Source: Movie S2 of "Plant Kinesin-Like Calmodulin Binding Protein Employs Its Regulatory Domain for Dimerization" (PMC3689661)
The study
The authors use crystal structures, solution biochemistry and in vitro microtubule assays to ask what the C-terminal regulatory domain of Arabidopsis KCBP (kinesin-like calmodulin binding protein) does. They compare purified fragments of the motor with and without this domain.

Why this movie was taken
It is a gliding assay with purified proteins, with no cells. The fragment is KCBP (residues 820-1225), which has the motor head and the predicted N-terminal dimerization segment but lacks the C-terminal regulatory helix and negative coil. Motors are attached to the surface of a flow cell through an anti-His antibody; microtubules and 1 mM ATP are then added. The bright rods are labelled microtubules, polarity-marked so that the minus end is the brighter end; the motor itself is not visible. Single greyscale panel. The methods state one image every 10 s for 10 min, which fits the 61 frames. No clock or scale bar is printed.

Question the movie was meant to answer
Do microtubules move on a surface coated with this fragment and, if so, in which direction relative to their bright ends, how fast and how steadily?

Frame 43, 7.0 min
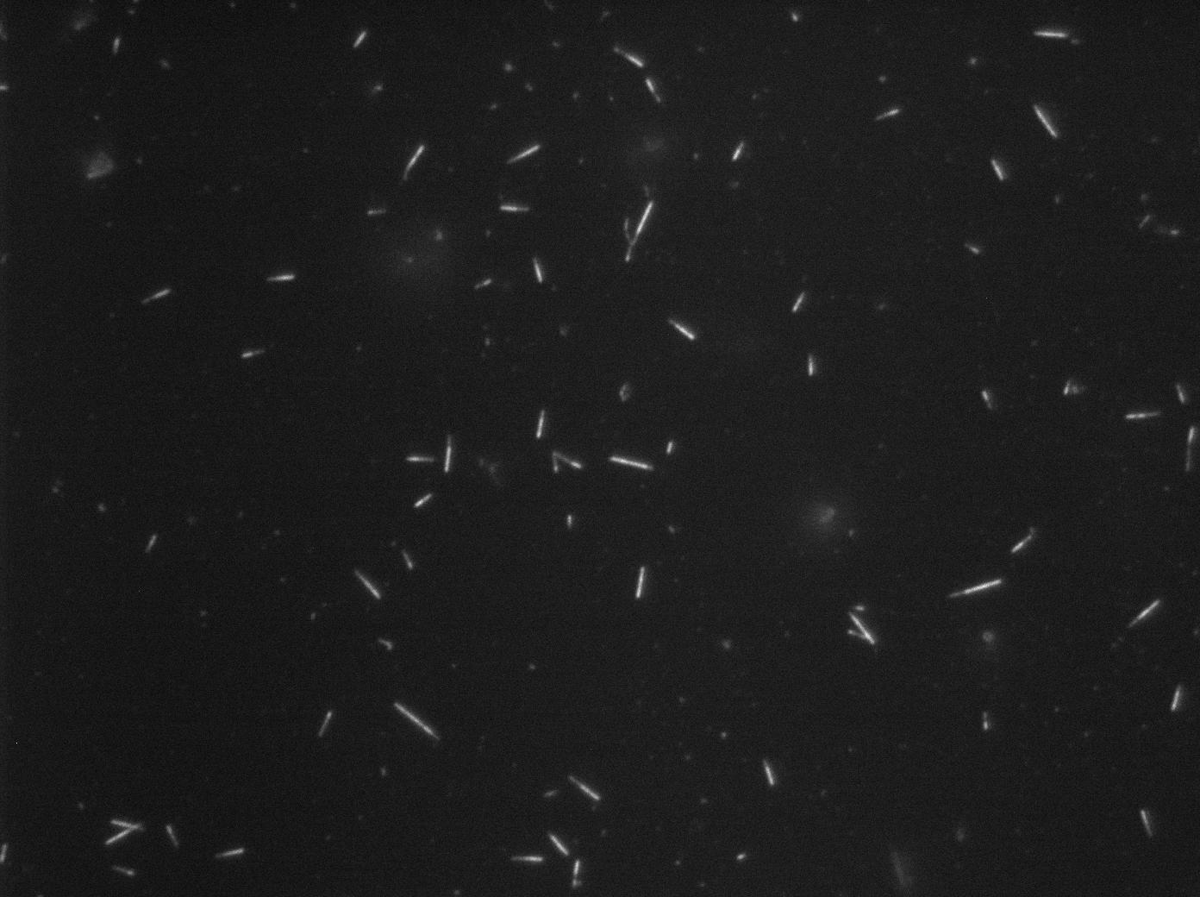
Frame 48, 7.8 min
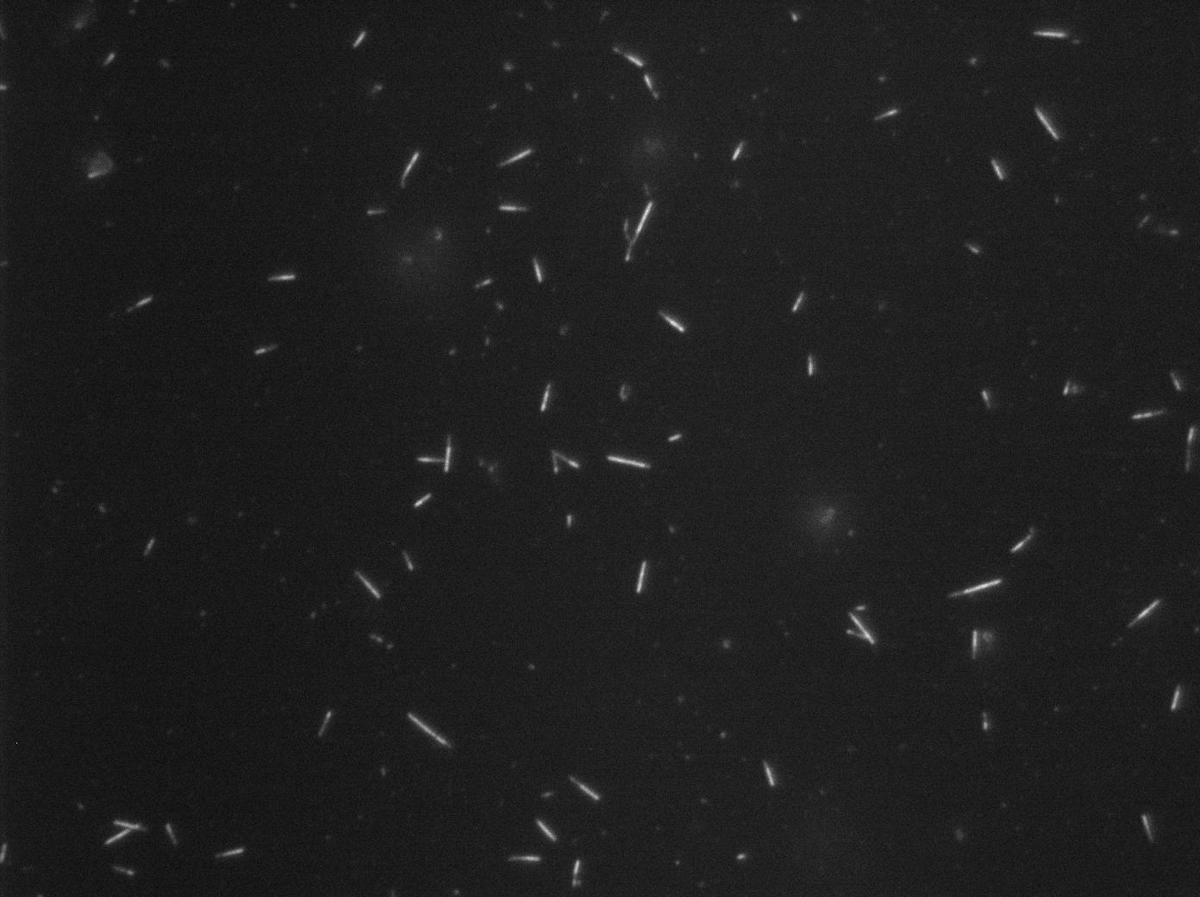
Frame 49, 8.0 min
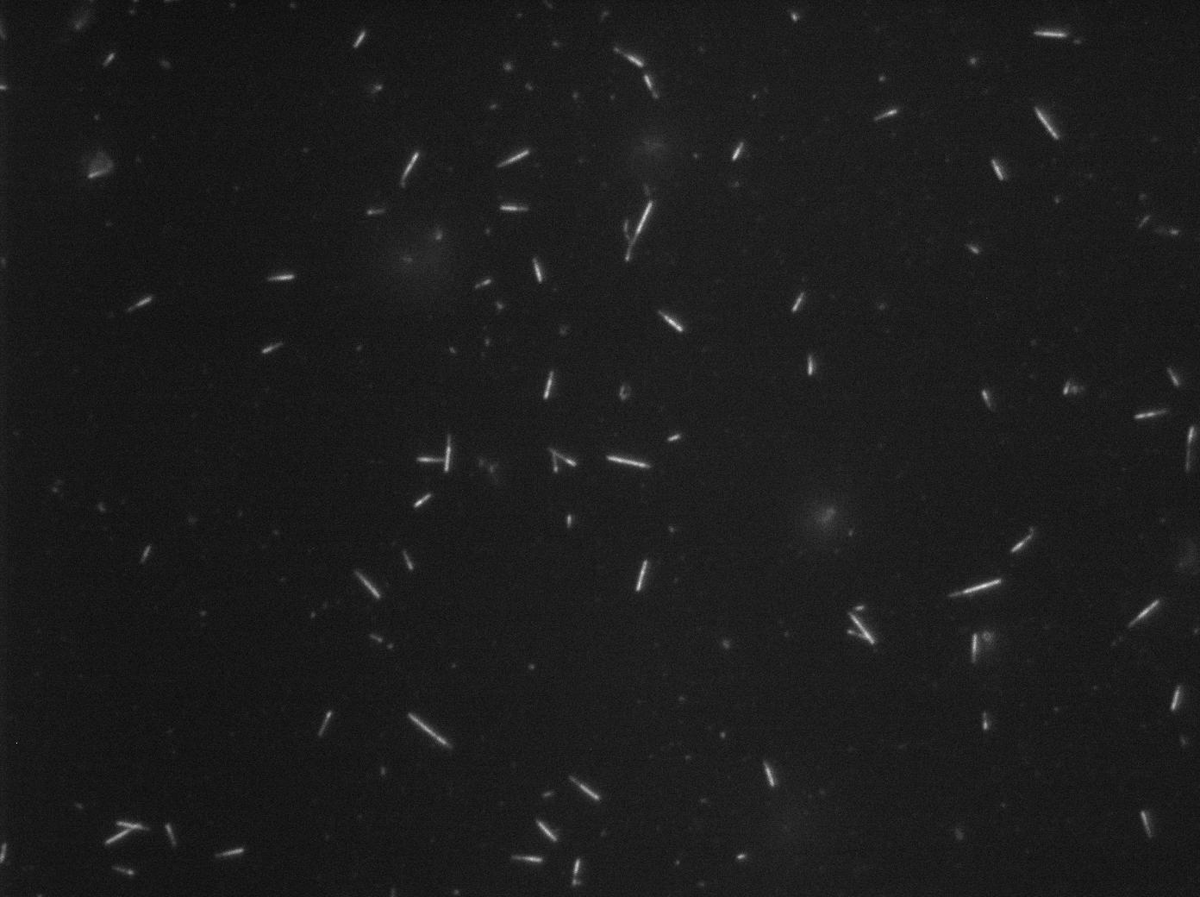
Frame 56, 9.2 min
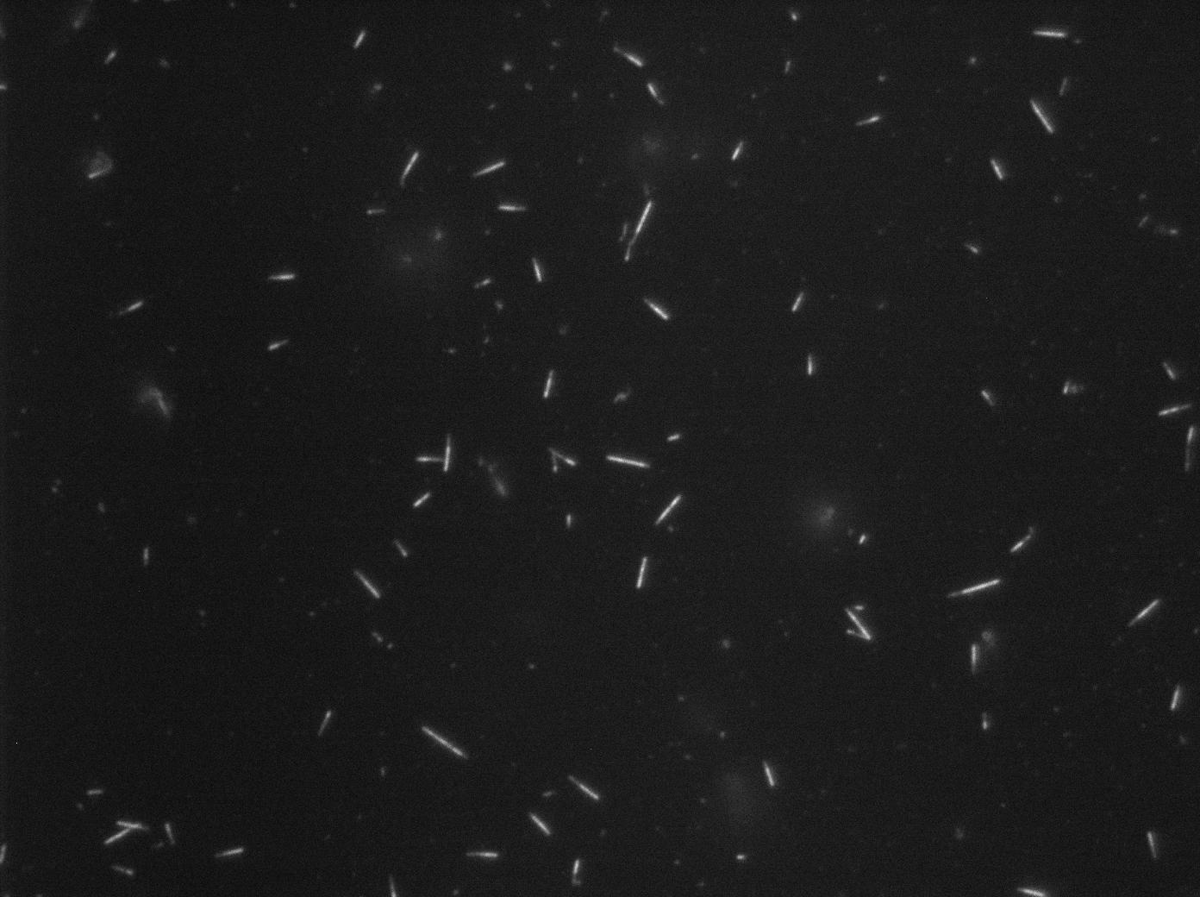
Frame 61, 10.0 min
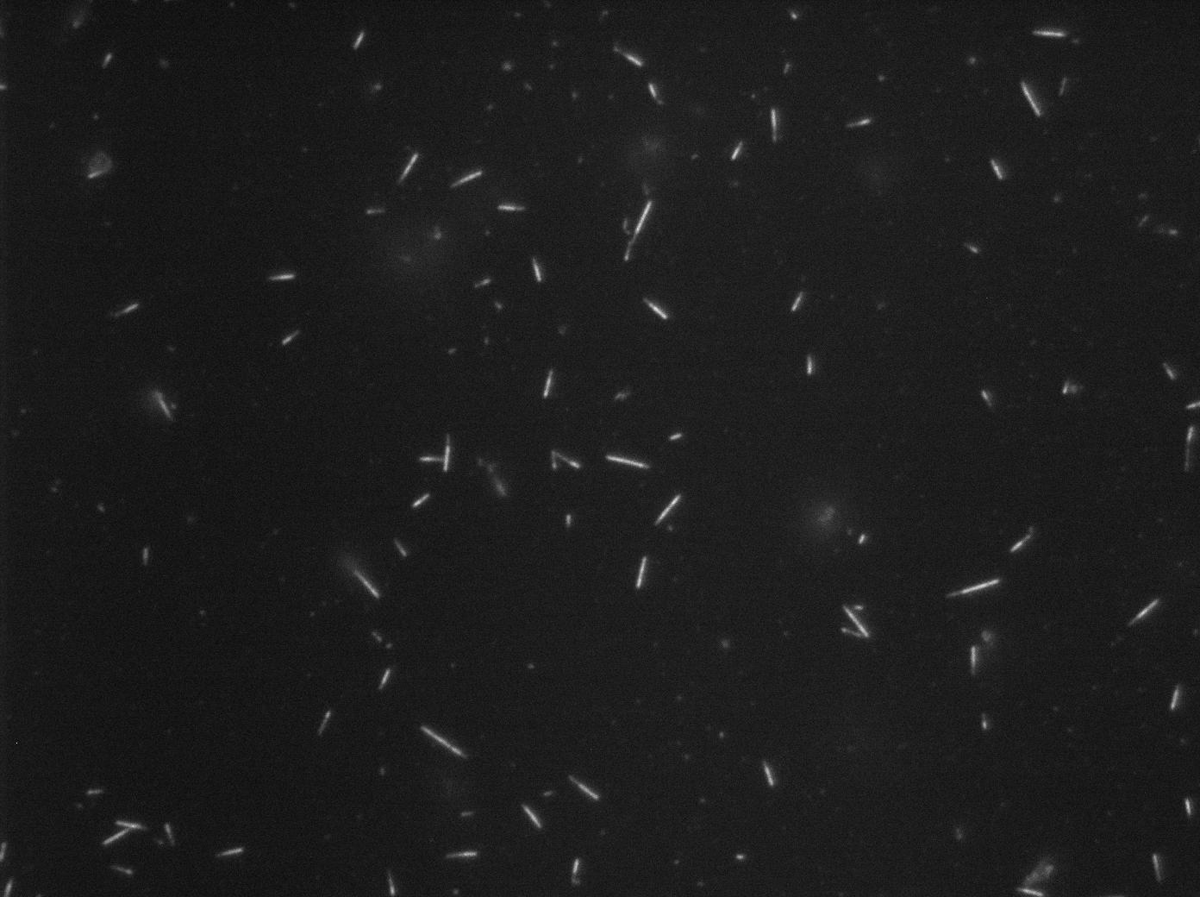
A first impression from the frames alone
Most movers in the central region arrest within about 1.5 min of each other and none visibly resumes, while movers nearer the field's edges keep gliding. Seen: the long near-horizontal filament is still from about 7.0 min and the T rod from about 7.3-7.5 min. The lower upright rod and the pivoting rod are nearly still from about 7.8 min, and the upper upright rod from about 8.0-8.2 min. The diagonal long filament and the upper marked rod are still from about 8.5 min. All hold their positions to 10.0 min, as far as the sheets resolve. Short movers in the upper and left parts of the field still advance over the same interval. This qualifies the earlier note that each filament stops at its own time: those stops looked independent, but these look clustered in place and time. ATP shared across the chamber is not exhausted, because edge movers continue. Inference: a regional change is possible, such as light damage turning motors into tightly bound brakes, local ATP loss or arrival of sticky material. Alternatively, irreversible stops may simply add up until few movers are left in a small sample.

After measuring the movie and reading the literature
Central microtubules fall still, perhaps by chance
Near the end of this movie all seven tracked gliding microtubules in the middle of the field are at rest while 10 of 24 elsewhere still move, but a still patch like this arises by chance often enough that one movie cannot show a local cause.

First, what cannot be done: this fragment has one movie, so no replicate, second field or longer recording can test a regional cause. The needed control, whether such a patch is rarer than chance, gives a mixed answer.

In this gliding assay, microtubules are pushed by surface-bound KCBP motors in bursts separated by pauses. The first reader saw movers in the middle of the field come to rest together near the end while others kept going.

The stillness is real. With drift removed, 0 of 7 ever-mobile central rods move more than 4 px in the last seven frames, against 10 of 24 elsewhere. Pixel change in the same box, which needs no tracking, also falls. The details are less tidy. Last movements spread over about 2.2 min; the long diagonal rod advanced until about 9 min; the T rod met another rod. Two of the seven restarted inside the claimed window, one after 37 still frames. Stillness of 1-3 min at the end of a movie is not proof of arrest.

Do central rods stop more readily than before? Not measurably: 6/39 per moving frame after frame 42 against 22/141 before, but six events allow anything from 0.06 to 0.31. What falls is restarting. Old pauses rarely end, which explains part of it. It does not explain all: matched for pause age, the centre shows 4 late restarts where 9.7 are expected (P=0.036), and short pauses elsewhere do not lengthen late. This counts against my preferred reading.

Is the patch rarer than chance? For these seven rods, tests give p=0.03-0.07 and unscaled simulations 0.002-0.004. The region was picked after looking. Allowing for that, shuffling gives a comparable patch in 21-55% of trials, a simulation scaled to field-wide movement in 44%, and unscaled ones in 5-29%. The contrast is absent in frames 49-61 and disappears when the circle is widened from 300 to 350 px.

I favour independent stop-and-go, at about 65%. A local change that hinders restarting stays open at about 22%. Light damage is poorly supported: movers and stopped rods share overlapping illumination. Local ATP loss is implausible with regeneration in the buffer. Movie S1, another fragment, shows no central quieting.

The paper reports bursts and pauses, without place or time. Stuck regions beside moving ones are published for a poorly blocked kinesin surface.

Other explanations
1. Local change that hinders resumption (surface patch, inactive motors, sticky material), about 22%. For: 4 against 9.7 matched resumptions; 0/6 against 8/15 recent movers; patches without motility are published for poor blocking. Against: stop hazard not raised; no contrast in f49-61; a circle of 300 px has 0/8 moving but 350 px has 3/14; 2 of 7 rods resumed within the window. A diffuse object settles near (500,500) from about f50 but touches none of the stopped rods. Needed and not possible here: a longer recording, a second field, a replicate.
2. Light damage, about 5%. For: the centre is brighter than the left edge. Against: late movers sit at background 23-33, stopped rods at 23-36 (p=0.19); most stuck rods checked keep their brightness; oxygen scavengers were used. Needed and not possible: dose change or unexposed field.
3. Local ATP loss, <2%: ATP diffuses (established knowledge), an ATP-regenerating system is stated, and other rods move.
4. Collision: seen for 1 of the listed rods, the T rod, which met the upright as the upright shifted 8 px at f44-45; not shown for others.
5. Measurement artefact, <3%: the same code follows 10 movers elsewhere; four of the central rods listed stay within about 1 px at the end, and raw pixel change agrees. Short rods (pivoting and left-central) jitter by 2-5 px, so small motions there are unresolved.

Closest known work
PMC3689661 (source; opened): same movie, bursts between pauses; left over: the place and time of the final stops.
PMC3108588 (opened by keyword; kinesin gliding and surface passivation): pausing or stalling in many assays, and with kappa casein some regions of the flow cell move while microtubules near the channel centre are stuck. Same: moving and stuck regions in one chamber. Different: whole-channel scale, different blocker, not shown to arise within minutes among rods that had been moving.
PMC9581516 (keyword lookup, no match): no use here.
PMC6510761 and PMC6904222 (abstracts in search only): motor spacing and resisting versus driving kinesins; leads on mechanism only.
What is left as new: a possible local fall in resumption, on 7 rods and 4 events, not established.

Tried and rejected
Loose linking broke fast rods into pieces; replaced by rod-only linking with orientation. Clustering of last-stop times by SD (p=0.07) was dropped because times elsewhere are cut off at f61. Illumination: no significant relation. Time since landing: moving fraction 0.39 in the first 8 frames, then about 0.1-0.2, partly from rods that never glide well; it does not single out the centre. Unscaled simulations overpredict late movement and were replaced by one scaled to the field; the scaling was fitted to the same data, so it is only a guide. My first reading, that resumption falls equally everywhere through pause age, did not survive a check and is withdrawn. Speeds in um were not computed: no pixel size is given.

